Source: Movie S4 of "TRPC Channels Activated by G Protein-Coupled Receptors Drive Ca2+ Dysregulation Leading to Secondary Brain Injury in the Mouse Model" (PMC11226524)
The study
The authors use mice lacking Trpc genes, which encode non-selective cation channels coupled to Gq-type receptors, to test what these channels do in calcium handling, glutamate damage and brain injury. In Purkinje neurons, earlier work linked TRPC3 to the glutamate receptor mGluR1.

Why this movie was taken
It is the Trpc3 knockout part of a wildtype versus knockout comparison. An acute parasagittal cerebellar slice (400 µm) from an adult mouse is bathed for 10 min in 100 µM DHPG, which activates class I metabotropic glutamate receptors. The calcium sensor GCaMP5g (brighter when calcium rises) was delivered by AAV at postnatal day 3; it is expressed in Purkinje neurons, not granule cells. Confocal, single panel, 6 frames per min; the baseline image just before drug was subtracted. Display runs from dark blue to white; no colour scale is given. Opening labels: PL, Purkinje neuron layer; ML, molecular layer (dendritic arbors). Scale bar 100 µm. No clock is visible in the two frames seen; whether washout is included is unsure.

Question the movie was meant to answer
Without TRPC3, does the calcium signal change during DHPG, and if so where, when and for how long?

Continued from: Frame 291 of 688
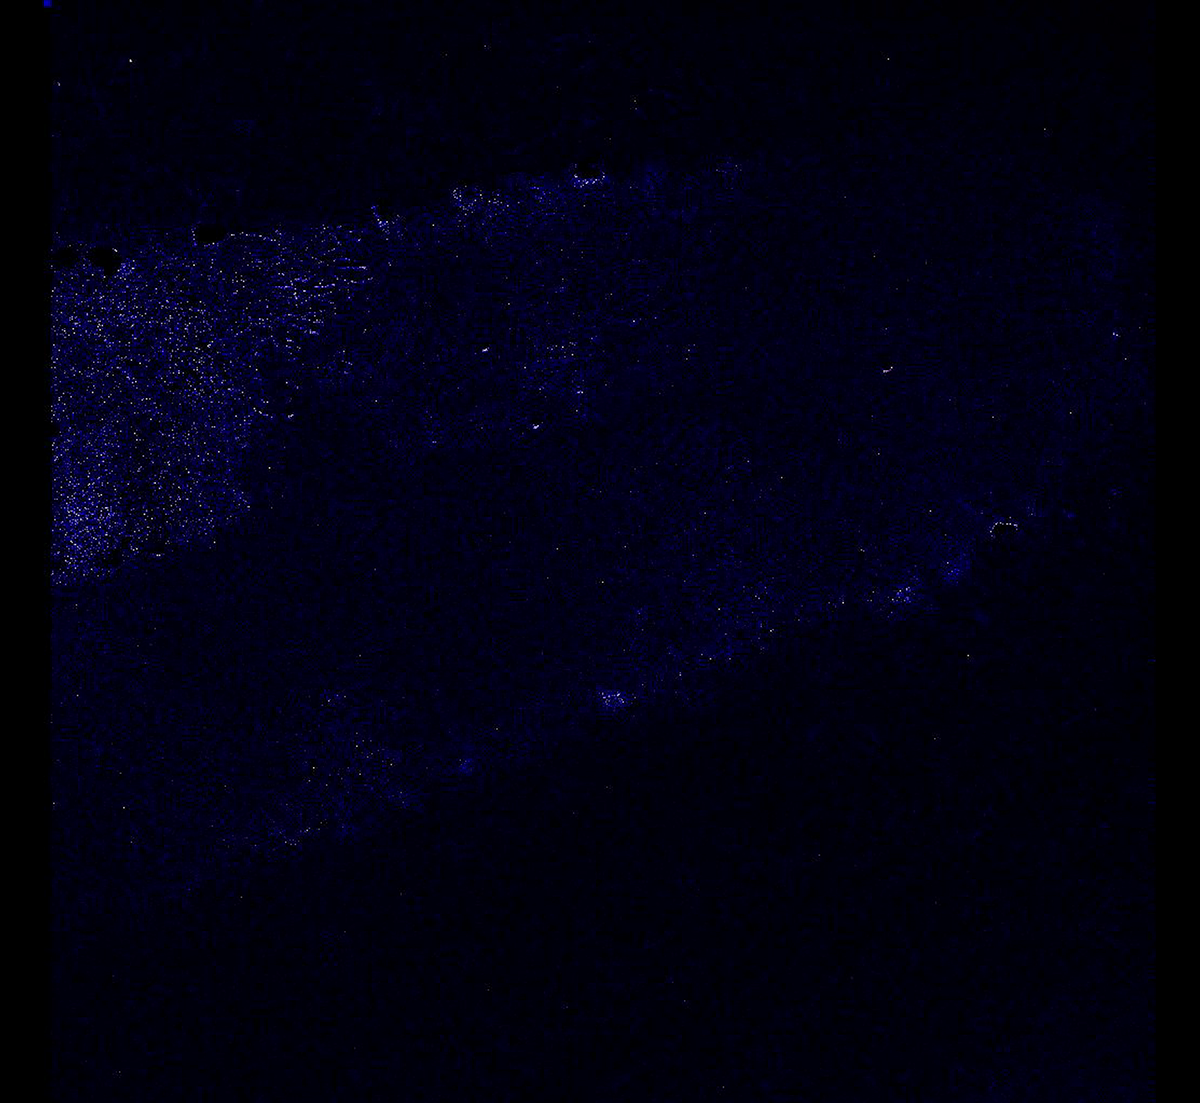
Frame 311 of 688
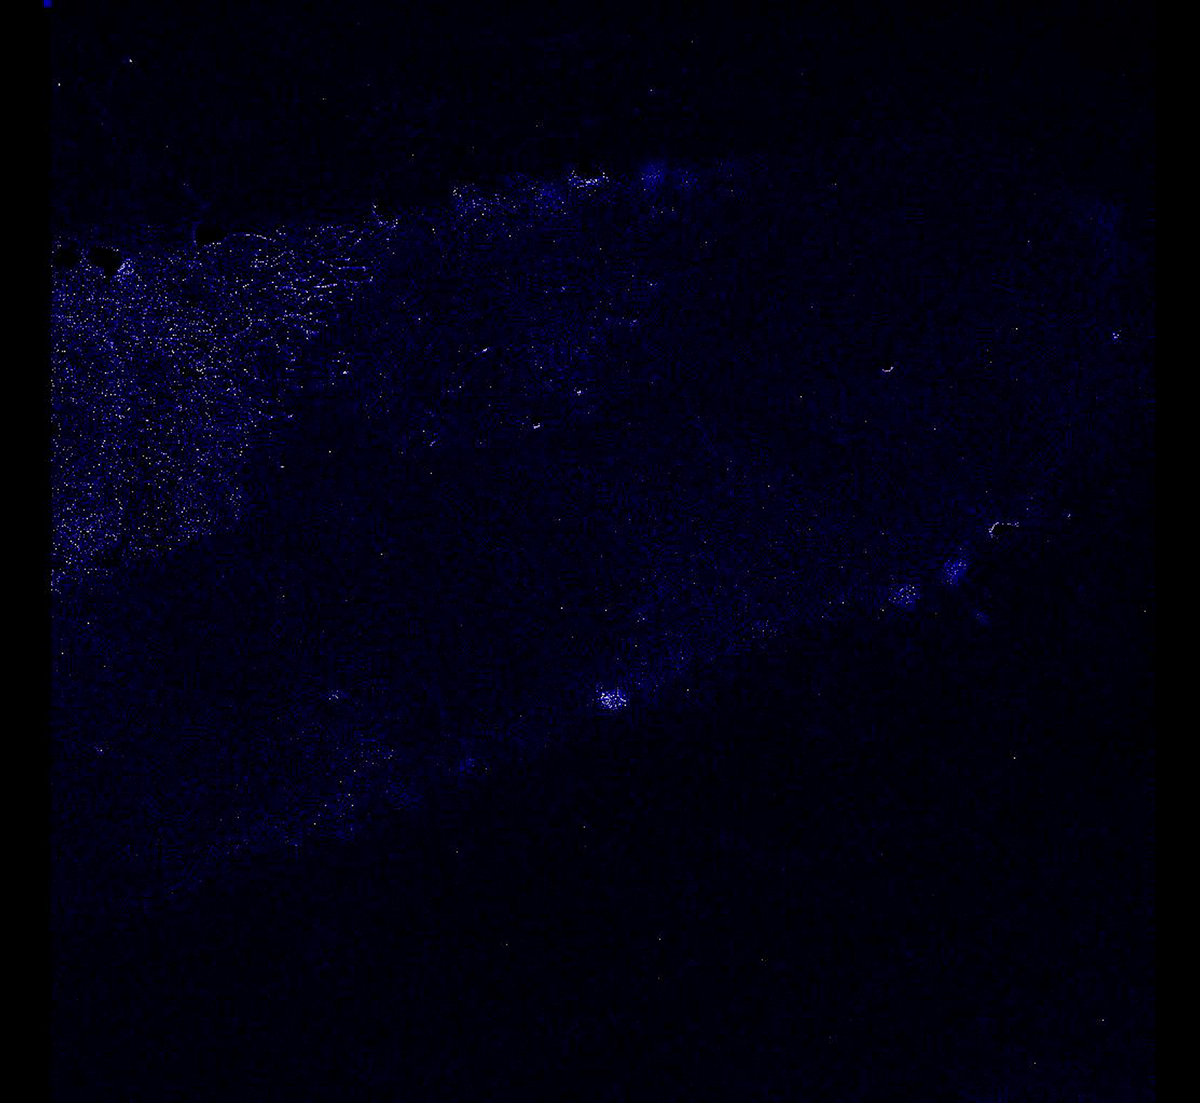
Calcium is now building in individual Purkinje cell bodies while the dendritic events die away. In the opposite row, one soma brightens in steps until it is the clearest signal among the moderately expressing cells, and another near the bend of the row fills in as a compact body. In the upper row, a soma that was barely visible rises above background with a fainter neighbour, and a small spot beside the black somata of the strongly expressing cluster brightens too. These cells fill across their bodies and hold or gain signal over two or three acquisitions, which slice movement explains poorly.

Meanwhile the distal glow in the strongly expressing cluster fades to ordinary grain, so its calcium has probably been pumped out or back into stores, and the dim glow in the opposite molecular layer thins out. Sharper branch outlines in the cluster are probably slight movement.

A sustained somatic rise could come from IP3-driven release or from firing that opens voltage-gated calcium channels. If DHPG is present, neither route strictly requires TRPC3. The short process on the granule-layer side below the bend flickers from image to image, as an axon or another small process with changing calcium might. Recruitment is now mainly somatic, and the molecular layer shows no general rise.

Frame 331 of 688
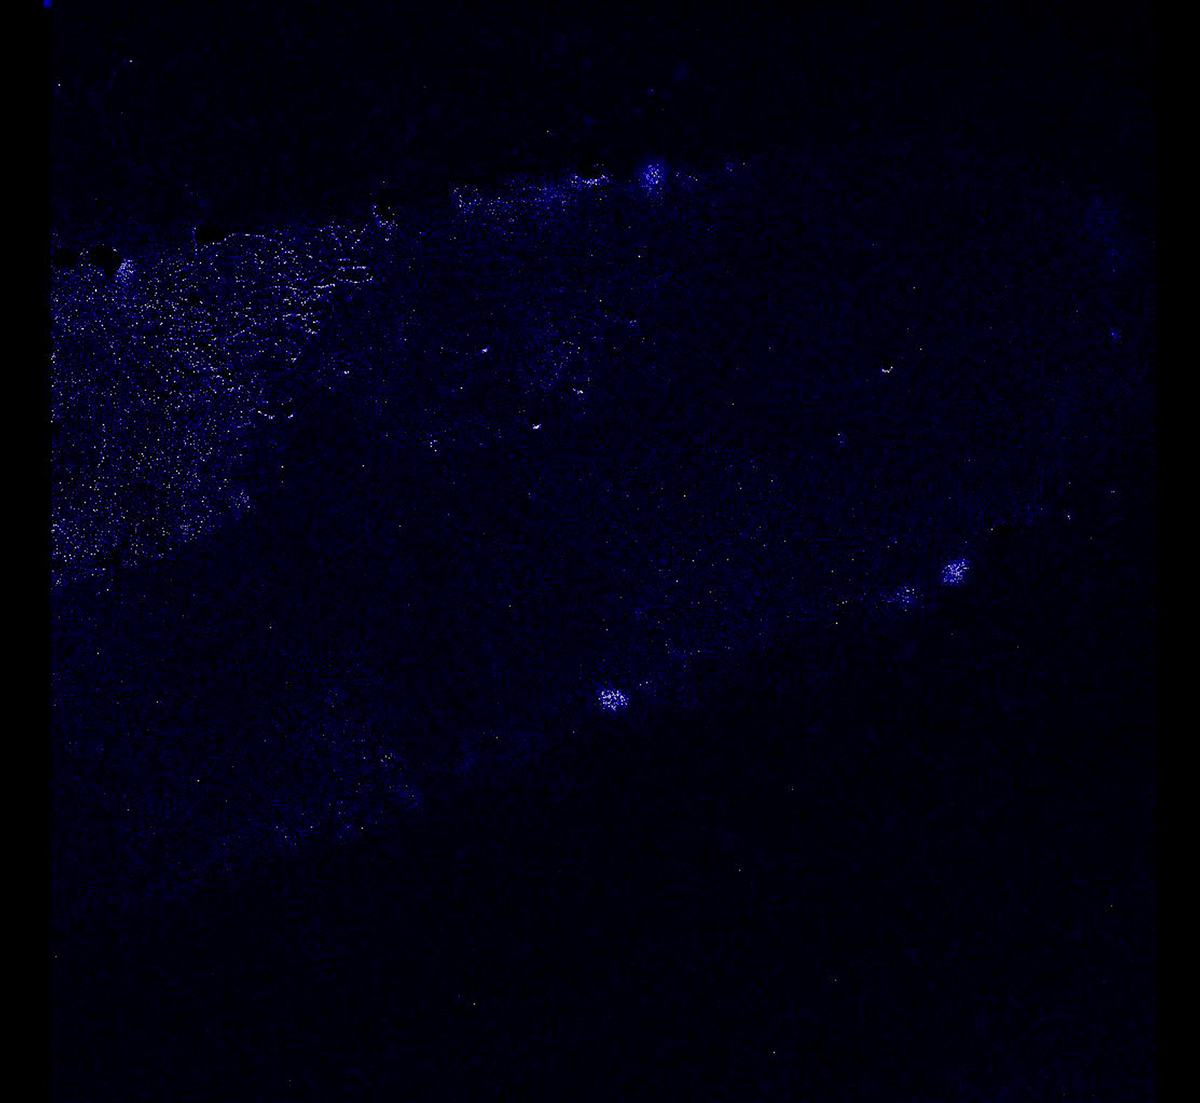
Calcium reaches a peak in three well-separated Purkinje sites at the same acquisition, at the end of this interval: the upper-row soma that was just emerging, the soma near the bend of the opposite row, and the spot beside the black somata of the strongly expressing cluster. Coincidence across both rows suggests a shared influence, such as drug level or common input, or chance. The bend soma overtakes its neighbour, which dims slightly. The brightest soma in that row holds its level, so its calcium has reached a plateau: entry or store release balances extrusion, as sustained firing or continuing IP3 signalling could produce.

The black-cored soma goes the other way. Its bright rim, steady for about a minute, disappears within two acquisitions and a dark spot returns, a step too abrupt for drift, so its calcium transient has probably ended. Branch outlines sharpening at one edge of the strongly expressing cluster, by contrast, grow slowly and fit slice drift.

Each image is held for about ten playback frames, so this interval spans roughly 20 s and the post-title movie lasts about 10 min, matching the DHPG bath. This is then near minute 4, with somatic calcium rising without TRPC3 but no general dendritic response.

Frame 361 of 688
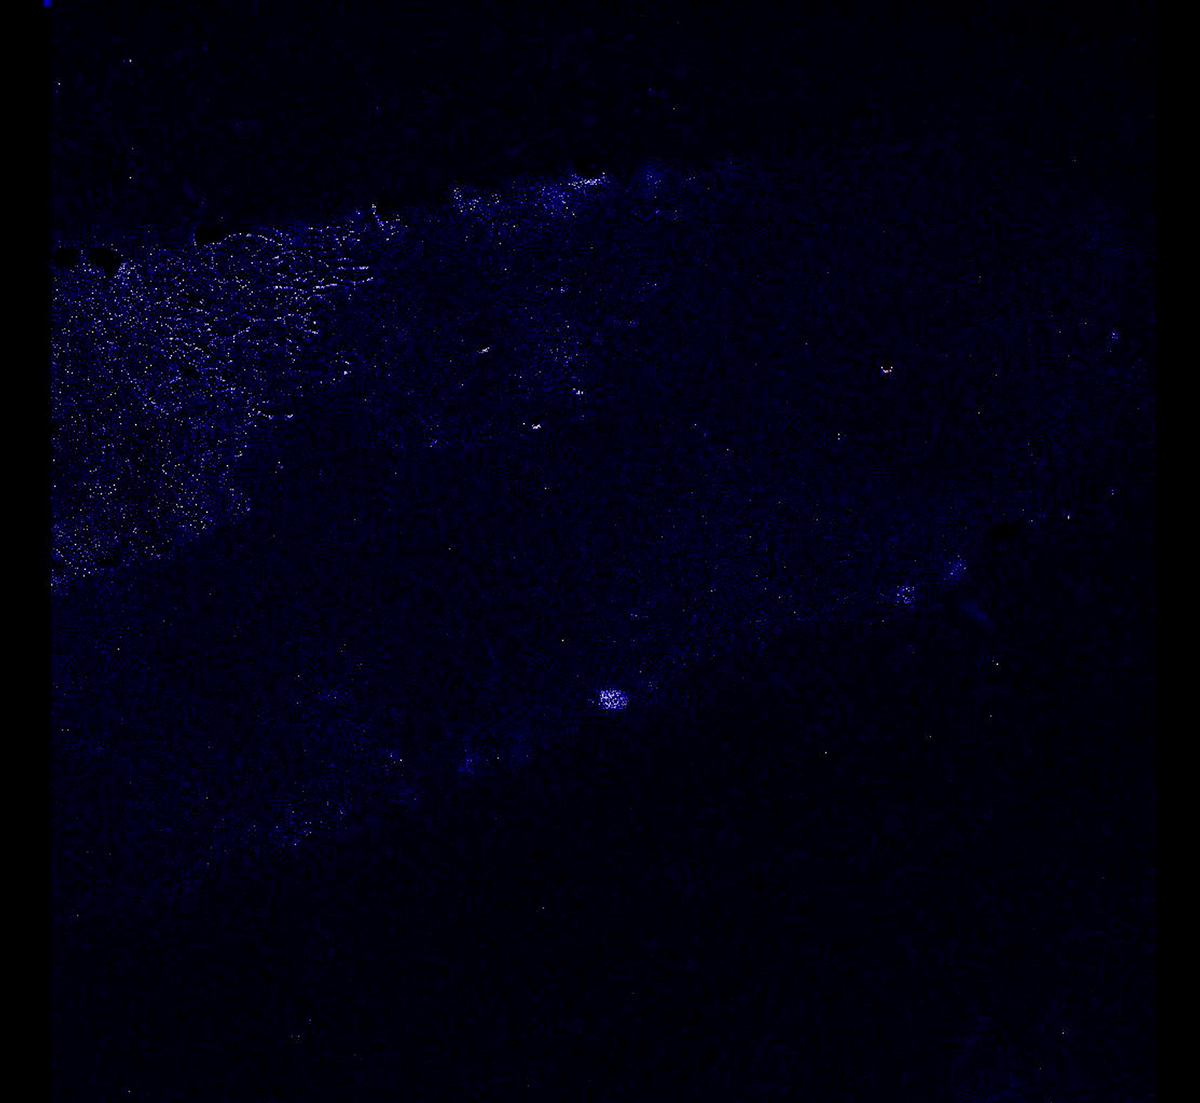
Calcium is now falling in two of the three most active Purkinje cell bodies, so most of these rises are transients lasting tens of seconds. The upper-row soma and the soma near the bend of the opposite row both dim to faint remnants over roughly 30 s, along with the spot beside the cluster's black somata. The brightest soma holds its plateau, and the neighbour near the bend stays weakly lit, so drug loss or a slice-wide focus shift is an unlikely cause.

Pumps and store reuptake have probably overtaken calcium supply in the fading cells, through receptor desensitisation, store depletion or an end to burst firing. The holding cell may still fire or release calcium. The black-cored soma's dark patch widens again to the size it had before its transient, so its calcium has probably returned below baseline.

Faint signal emerges in a couple of other opposite-row somata and in a short granule-side process, possibly an axon, while a diffuse patch in the upper row, beside the soma with the bright rim, continues to rise. Activity is therefore passing between individual cells, and without TRPC3 the dendrites show no general response now.

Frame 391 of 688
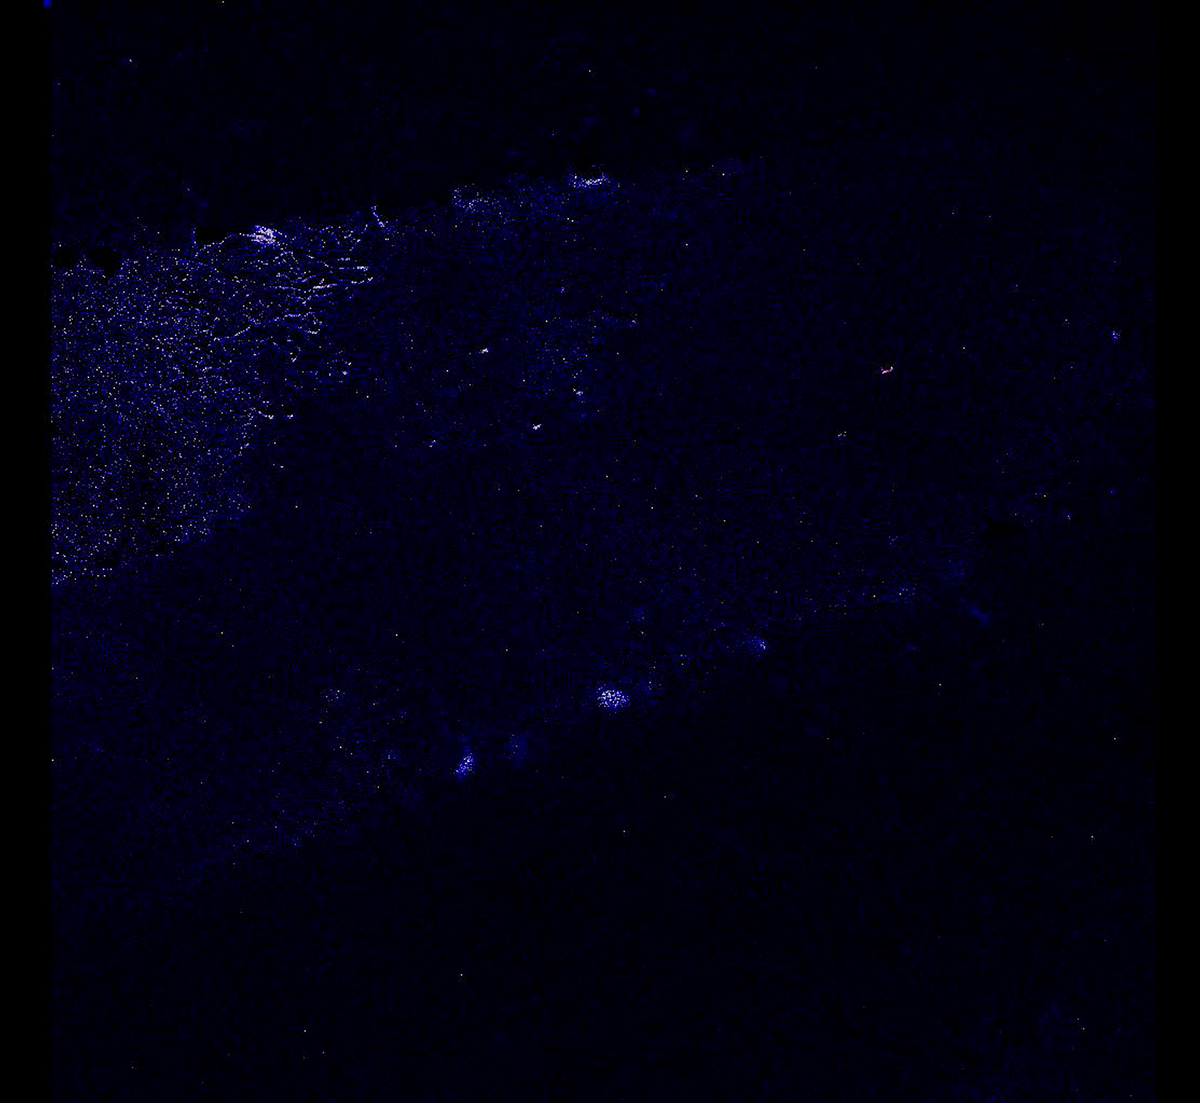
Calcium activity keeps changing hands among individual Purkinje neurons. At the margin of the strongly expressing cluster, a cell body or its dendritic root in the upper row brightens from near background over about two acquisitions and then holds. In the opposite row, one of the faint somata noted earlier climbs in steps to become the second-brightest cell there, and another appears only at the end. Both somata near the bend, including the weakly lit neighbour, fade almost completely, as do the upper-row remnants.

The long-active soma keeps its plateau, now for more than a minute, so cells differ in duration as well as onset. That staggering fits cell-specific firing or different IP3 sensitivity and store filling better than a common TRPC3-free dendritic drive, but the movie cannot separate these.

Sharper branch outlines beside the newly lit upper cell suggest continuing drift, which may exaggerate its rise. The dim spread through the molecular layer seen earlier does not return.

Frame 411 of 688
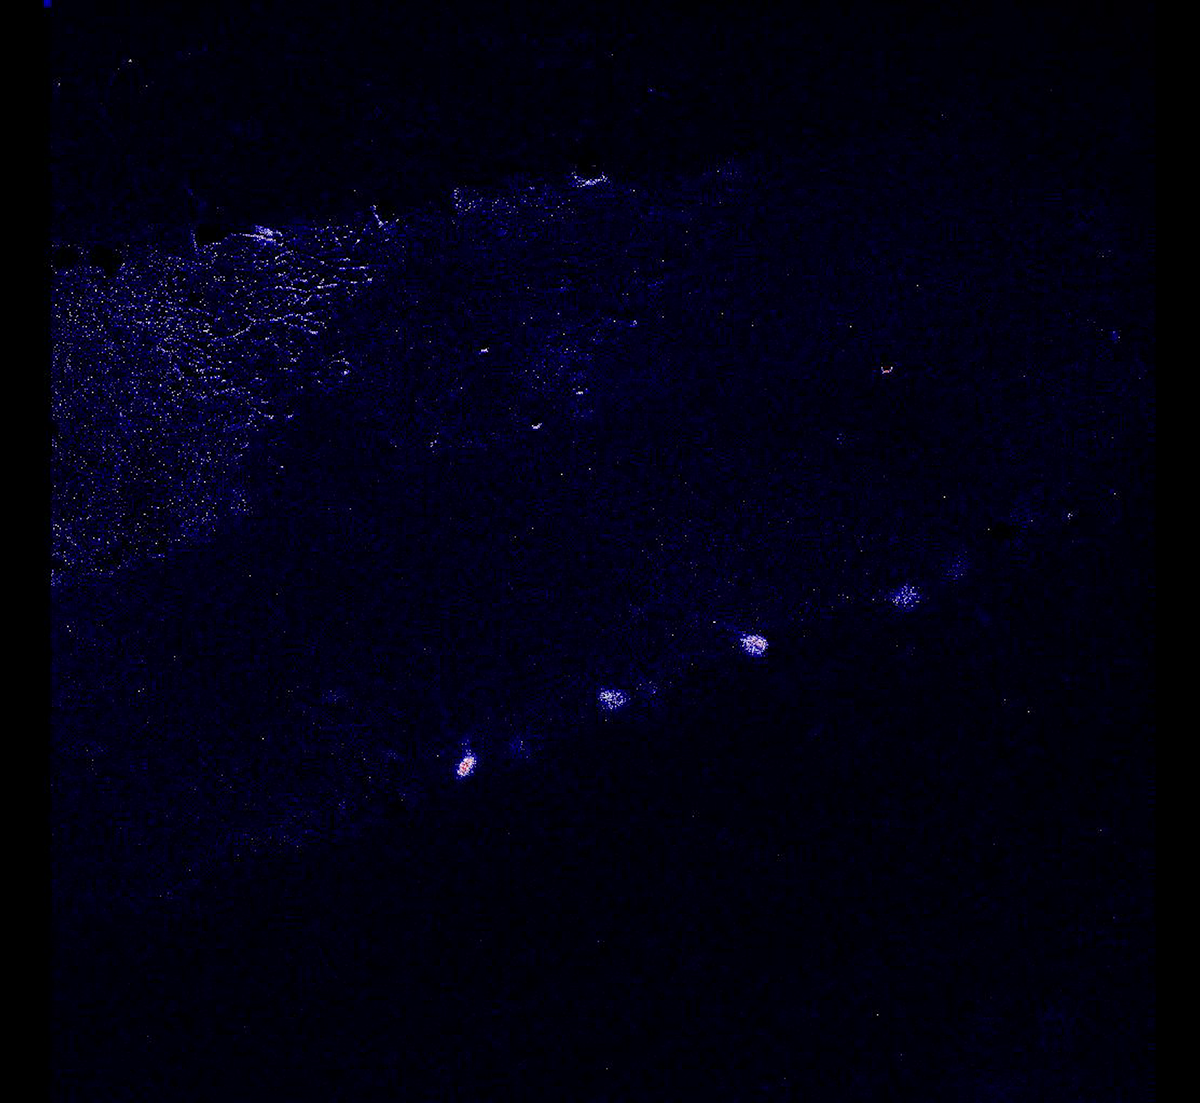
Calcium rises sharply in several Purkinje cell bodies of the opposite row within two acquisitions, about 20 s. The two somata climbing earlier brighten in two steps and now outshine the long-active cell, which holds its plateau between them. A soma near the bend, the neighbour that had faded about half a minute before, fills again in the first step and then holds. Its response is repeating, so desensitisation or store depletion did not end it for good.

The upper-row soma dims meanwhile, so a focus shift across the whole slice is unlikely, though a shrinking dark spot beside the bend leaves room for local movement there. Three onsets or jumps in one acquisition look more coordinated than the earlier staggering, perhaps through shared input or chance.

Faint stubs reach from the two brightest somata toward the molecular layer, probably proximal dendrites. The arbors beyond stay near baseline, which fits somatic firing or local store release. Without TRPC3, large calcium rises persist, but remain mainly somatic here.

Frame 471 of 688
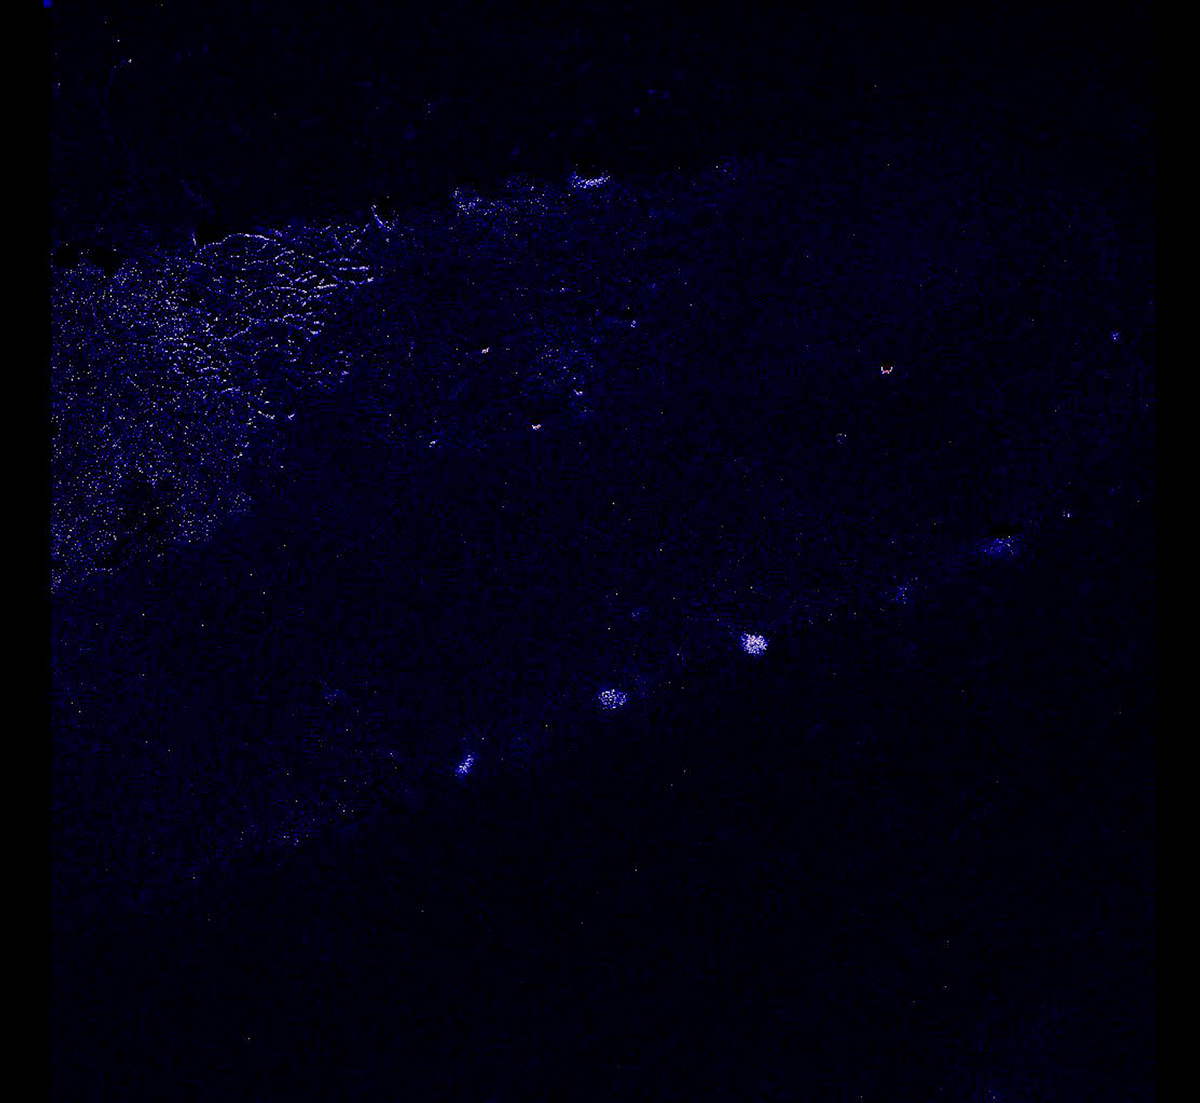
The Purkinje cell bodies that rose together are now following separate courses. In the opposite row, the soma farthest from the bend holds its high calcium for about 20 s, then declines over the next 40 s. Its bright counterpart nearer the bend keeps climbing, peaks about 30 s in and then subsides only partly, while the long-active soma between them holds its plateau. These divergent decays make a shared drive less likely and fit differences in firing, store release or calcium extrusion.

The soma near the bend that had just risen again fades, brightens once more about 40 s later, and dims within one image. Such repetition suggests bursting or cycles of IP3-driven release and refilling without TRPC3. At the end another bright body appears farther along the bend, directly on the granule-layer side of the black-cored soma, so it may be that same cell or a close neighbour.

The upper-row cell fades. Within the strongly expressing arbors, a small mid-to-distal patch brightens weakly over the last few acquisitions, a faint return of the earlier dendritic activity. Just distal to it another patch loses its grain and stays dark, through locally lower calcium or slice drift. No dendritic tree lights up as a whole.

